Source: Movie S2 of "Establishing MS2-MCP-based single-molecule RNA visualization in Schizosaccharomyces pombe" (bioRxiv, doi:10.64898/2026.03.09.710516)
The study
The authors work on labelling RNA in living Schizosaccharomyces pombe. RNAs carrying MS2 stem-loops are bound by MS2 coat protein (MCP) fused to tandem StayGold (tdSG), a photostable green fluorescent protein. They express MCP-tdSG from constitutive promoters of different strengths and compare the images.

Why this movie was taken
It tests one promoter, mad3, driving MCP-NLS-tdSG (NLS, nuclear localization signal). Top panel: cells whose mad2 gene carries 24 MS2 stem-loops in the 3'UTR and a C-terminal EGFP made non-fluorescent by mutation. Bottom panel: control cells with MCP-tdSG but no MS2 stem-loops. Green is MCP-tdSG, whether bound to RNA or free; cell autofluorescence can also add to it. The frame marked 0 sec is a grey transmitted-light view showing cell outlines; the last frame, marked 250 sec, is green fluorescence. Widefield microscopy at 30 °C, Z-stacks every 5 s, shown as maximum intensity projections. No scale bar is shown.

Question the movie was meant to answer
How is the green signal distributed within cells with and without MS2 stem-loops, and how does it change over time?

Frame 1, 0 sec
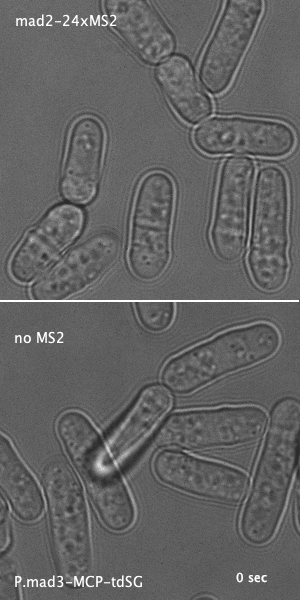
These rod-shaped fission yeast grow at their tips and divide by building a septum across the middle. Each expresses MCP-NLS-tdSG from the mad3 promoter, a checkpoint gene's promoter that is probably weak. The NLS should draw unbound coat protein into the nucleus, keeping the cytoplasm dim. In the top strain, mad2 mRNA, which encodes a spindle checkpoint protein, carries 24 stem-loops, each able to bind an MCP dimer, so a single transcript could gather enough StayGold to appear as a spot, in the nucleus where it is made or in the cytoplasm after export. Yeast mRNAs of this kind are usually present at only a few copies per cell. The control strain shows what free MCP and autofluorescence look like without a target.

At 0 sec the cells look intact and typical of a growing population: most are smooth-walled rods, and at least two in the mad2 strain have a line across the middle, consistent with a septum late in division. Granules in the cytoplasm are probably lipid droplets and vacuoles, not RNA. One control cell tilts out of focus across its neighbour, so their signals may overlap in projection. Transmitted light cannot yet show where MCP or mad2 mRNA is.

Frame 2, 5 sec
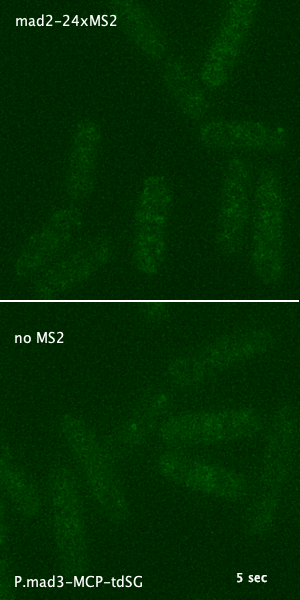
The coat protein is scarce in both strains: the mad3 promoter supplies so little MCP-NLS-tdSG that whole cells barely rise above background. The switch from transmitted light to fluorescence is not itself a cellular change. The NLS has not produced the distinct bright nuclei and dim cytoplasm expected earlier; faint, grainy signal reaches toward the tips, although one control cell is slightly brighter near its middle, possibly from nuclear MCP. Autofluorescence, for example from flavins, could make up much of this haze.

In the mad2 strain, one cell has a compact spot near its tip, well away from the usual central nucleus. This could be an exported mad2 transcript carrying several MCP dimers. However, the tilted control cell also shows one or two small spots, which cannot be MS2-tagged RNA and may be autofluorescent granules or MCP aggregates. A single spot is therefore not proof of mRNA; its persistence and movement in later frames will be more informative.

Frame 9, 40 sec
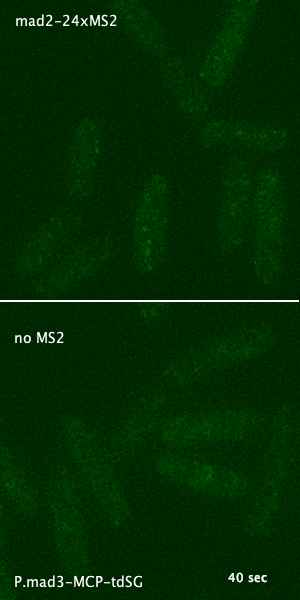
Mobile cytoplasmic particles, probably individual mad2 mRNAs carrying several MCP-tdSG, now give the tagged strain a pattern the control largely lacks. Compact spots come and go at different places in several tagged cells, and two cells show groups of bright ones at 30 s. By 40 s one cell has three or four spots in one half, beyond a faint line across its middle that is probably a septum, while another has spots along its edge. In other work, fission yeast cells hold on average only 3 to 4 mad2 mRNAs (PMC9340482), so a handful of spots is about what single transcripts would give. An mRNA-protein particle in yeast cytoplasm can typically diffuse about a micrometre in 5 s, so most spots are hard to follow between frames. More spots at 40 sec need not mean new transcription.

Control cells make weak, scattered spots, rarely as bright. One keeps a diffuse, grainy patch near its middle. This is probably the nucleus, because strains with other MCP promoters show similar mid-cell patches. The haze has lost about a tenth of its signal since 5 s in both strains, so bleaching has begun.

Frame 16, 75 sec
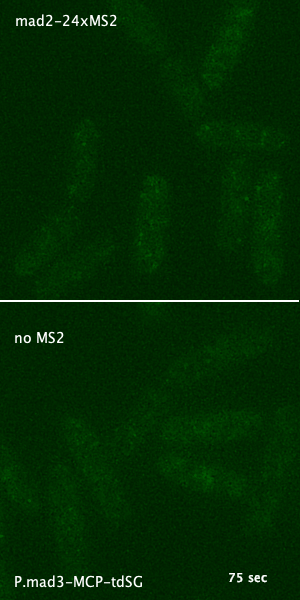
Tagged mad2 mRNAs probably keep diffusing through the cytoplasm, so the number of visible spots rises and falls without a lasting trend. Few show at 45 s, several tagged cells have clear spots at 55 to 70 s, and fewer stand out at 75 s. The mad2 mRNA half-life is about 8 minutes in other work (PMC9340482), so synchronous synthesis and decay is an unlikely cause; particles moving during the Z-stack can blur or be missed, especially with so few MCP-tdSG per RNA.

Some particles move less: one tagged cell keeps one or two spots near the same end from 60 to 70 s, shifting by a fraction of the cell width between frames. These may be the same particles, although identity remains uncertain.

The cell with a line across its middle has spots in both halves by 65 s, but the half that was richer at 40 s still shows two to three times as many from 50 to 75 s. Its haze is equal in the two halves. If the septum already separates two daughters, they may hold unequal numbers of transcripts, as chance would allow with only a few mRNAs to share; repeated views of one slow particle add to the difference.

The control stays mostly hazy, and its mid-cell patch, probably nuclear MCP, persists.

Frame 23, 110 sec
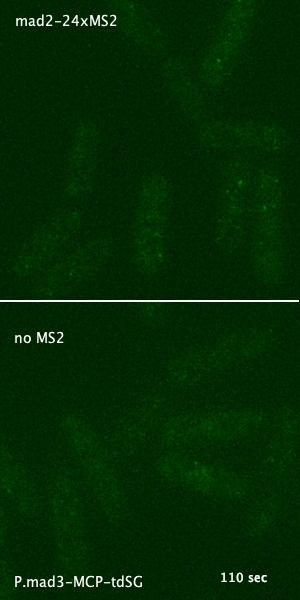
Some tagged particles, probably mad2 mRNAs with bound MCP-tdSG, are more constrained than free diffusion alone would predict. In one tagged cell, a bright spot stays near the same side from 75 to 110 s, shifting in small steps to end roughly half a cell width closer to one tip. In the cell with the septum-like line, a spot remains almost fixed near one end from 80 s onward, close to where one lay at 60 to 70 s. Attachment to a membrane or organelle, or incorporation into a larger mRNA-protein complex, could slow them; a green aggregate is also possible. The spot near a cell end is unlikely to be a transcription site in a nucleus; the side spot begins only a little off mid-cell, so its first positions are less decisive.

Most other spots still appear for only one or two frames, so mobility seems mixed. At 85 s, at least five tagged cells show bright spots together, among the clearest of the movie so far. Separate cells share no transcripts, so a moment of good detection explains this better than a transcription burst, and spots are no more numerous at 110 s.

Control cells show occasional weak spots, but none persists comparably; their stable feature is still the grainy mid-cell patch.

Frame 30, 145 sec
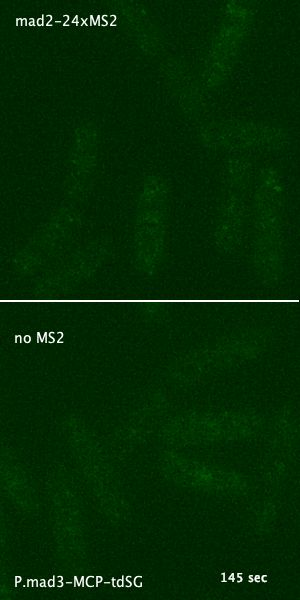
Labelled particles in the mad2 strain, probably mad2 mRNAs, drop out of view in almost every tagged cell at 125 to 130 s. Two tagged cells each keep a spot near one end until 120 s, but neither stands out at 130 s. Because unconnected cells lose their spots together, and the control's weak spots fade at 125 s too, a lapse in detection explains this better than release from a tether or RNA decay. The loss therefore says little about how long those particles were held. The bright spot near the side of a third cell is a different case: it is already faint or gone at 115 s, while other cells still show spots, so it may have moved away, lost MCP or bleached.

Spots return from 135 to 145 s, mostly at new places. One of the paired tagged cells shows spots near one end, finishing as a small clump. This could be two or three transcripts close together, or one particle smeared as it moved during the Z-stack.

Control cells form no comparable spots, and their mid-cell patch persists. The haze has lost close to 30% since 5 s in both strains. The equal loss points to bleaching of tdSG or autofluorescence rather than a loss specific to mad2 RNA, and spots carrying few tdSG will become harder to detect.

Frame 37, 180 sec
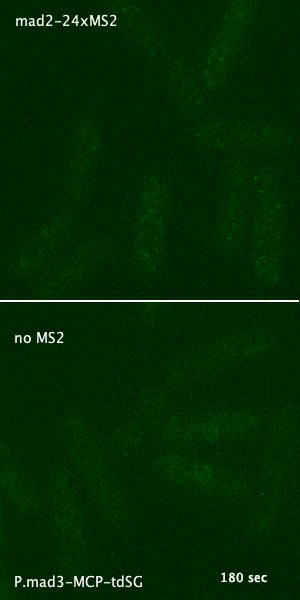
Exported mad2 mRNAs, if the spots report them, keep redistributing through the cytoplasm without forming lasting clusters. The clump near one tip at 145 s is reduced to smaller, weaker spots by 150 s, which favours transcripts briefly close together or one smeared particle over a stable aggregate. Almost no spots stand out in any tagged cell at 155 s and few at 160 s, yet several return by 175 s. Because separate cells do not share transcripts, this common dip reflects detection near the noise limit rather than RNA decay and resynthesis; cell outlines stay equally sharp, so a large focus change is unlikely. Fewer bright spots show now than before 120 s, as continued bleaching would produce.

At 180 s, the cell that held the clump has spots at both sides and near its opposite end, and its neighbour has one toward an end. Another tagged cell carries a bright spot near one end at 175 and 180 s. These positions suit cytoplasmic RNA better than a central nuclear transcription site.

Control cells still lack comparably bright spots. The mid-cell patch persists, and a second control cell is slightly brighter near its middle, which further favours weak nuclear MCP, though some autofluorescence remains possible.

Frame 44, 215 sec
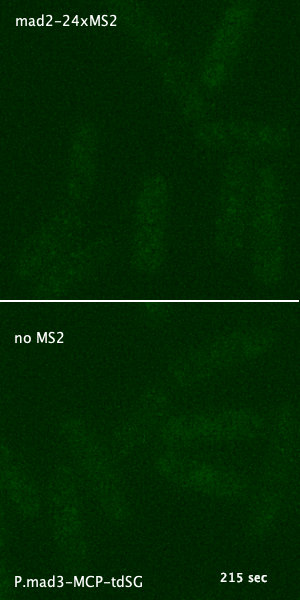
The mad2 strain's labelled particles, probably exported mad2 mRNAs, sink below detection by 215 s, although the cells keep their diffuse signal. At 185 s the cell lying across its neighbours has several spots along one side and near one end, and a neighbouring cell keeps a spot at its side from 180 to 185 s, so brief confinement still occurs. Almost nothing stands out at 190 s, but at 195 s several tagged cells, including both paired cells, again show clear spots. Such quick changes fit moving particles seen near the noise limit. After that only isolated spots appear, such as one near an end of the cell lying across its neighbours at 205 s.

RNA decay is a weak explanation for the shared loss, since a half-life of about 8 minutes is balanced by new synthesis in growing cells. The haze has fallen nearly 40% since 5 s in both strains, while cell outlines have not softened relative to it. Bleaching is therefore the likelier cause, and defocus is not supported: sparse tdSG on each RNA would drop below the noise first.

Control cells again form no comparable group of spots. Their mid-cell patch fades in step with the cytoplasm around it and stays nearly twice as bright, as expected if it is nuclear MCP losing signal to the same bleaching.

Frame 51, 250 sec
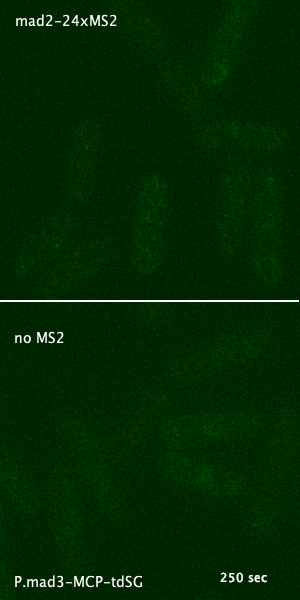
Tagged mad2 mRNAs, if the spots report them, are now at the limit of what so few MCP-tdSG can reveal. One tagged cell shows a short streak of signal at 220 s, and one of the paired cells has weak spots at its side and middle at 225 s, but no general return follows: most frames from 215 to 245 s have almost no spot that clears the noise. This sustained loss fits bleaching, which leaves each RNA with too little light, better than a passing loss of focus. The haze is down by just over 40% since 5 s in both strains.

At 250 s a few cells, including both paired cells, carry a small spot again, so some labelled particles probably remain. Another tagged cell stays brighter and grainy near one end from about 225 to 250 s, perhaps through confinement of several particles.

Control cells still make no comparable spots, while the mid-cell patch, probably nuclear MCP, persists. Low MCP supply from the mad3 promoter probably limits free background, but also leaves each RNA only just detectable. Because detection fades, the fall in visible spots cannot be read as a fall in mad2 RNA, and the movie cannot rule out modest changes in abundance.

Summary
Tagged mad2 mRNAs can gather MCP-NLS-tdSG on their 24 stem-loops, so that a few molecules appear as spots above scarce free coat protein. Transmitted light at 0 sec shows intact rods, some with a probable septum. From 5 sec, whole cells of both strains barely exceed background, consistent with low MCP supply from the mad3 promoter, although autofluorescence contributes an unknown share.

By 40 sec several tagged cells carry small spots, probably exported transcripts. Most change place or vanish within a frame or two, as expected for diffusing particles sampled every 5 s. Some stay confined longer: one near a cell side from 75 to 110 s, another near a cell end from 80 to about 120 s. Bright spots are most numerous from about 55 to 100 s. Spots drop out across tagged cells at 125 to 130, 155 and 190 s and return by 145, 175 and 195 s, so detection limits explain these dips better than RNA turnover. After 200 s few spots clear the noise. The haze falls by just over 40% in both strains, so bleaching probably hides the RNAs; mad2 mRNA half-life is about 8 minutes in other work (PMC9340482), and decay would be offset by synthesis. Control cells show only weak, scattered spots and a persistent mid-cell patch, probably nuclear MCP.

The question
With stem-loops, faint haze fills the cells and a few compact spots lie throughout their length and width, without clear preference for sides or ends, changing place over seconds (30 to 40, 65, 85, 110 s). Without stem-loops, the haze is similar and comparable spots are much rarer: over the movie the tagged cells give about four times as many bright spots as a similar area of control cells, and about seven times as many of the brightest. One control cell keeps a diffuse mid-cell patch throughout, nearly twice as bright as its cytoplasm. Haze dims equally in both strains, and visible spots fall from many before 120 s to very few after 200 s.

The movie answers the question partly. The strain difference is visible, clearest from 30 to 110 s, and supports stem-loop-dependent spots. Near-noise signal, bleaching, few cells, 5 s sampling and no nuclear marker limit counting, tracking and assignment to nucleus or cytoplasm.

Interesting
1. The mid-cell patch is clearest in one control cell, weaker in a second, and less obvious in tagged cells. In companion movies with the lon1, pak1 and short cdc2 promoters, mid-cell patches appear in both strains, so it is probably nuclear MCP. In all four movies the patch stands out less from the cytoplasm in tagged cells; tagged RNA might carry MCP-NLS out during export. Confidence is moderate for nuclear MCP, low for the export idea, because cells are few. A nuclear marker, cells without MCP, and nuclear-to-cytoplasmic ratios across many cells would test this.

2. Some spots pause near a cell side or end for tens of seconds. Transcripts might be tethered temporarily, for example to cortical ER or in polysomes. Confidence is moderate for pausing, low for the cause. Faster single-plane tracking with an ER marker, with and without puromycin, could separate these.

3. In the clearest cell with a septum-like line, one half shows about twice as many spots as the other up to 120 s, though haze is equal. With 3 to 4 mad2 mRNAs per cell on average (PMC9340482), daughters could inherit unequal numbers by chance. Confidence is low: it is one cell, and slow particles are seen repeatedly. Single-molecule FISH against mad2 in many septated cells, with DNA stain, would test for unequal sharing, validate the spots and count nascent RNAs, since no tagged cell here shows a lasting bright central spot.

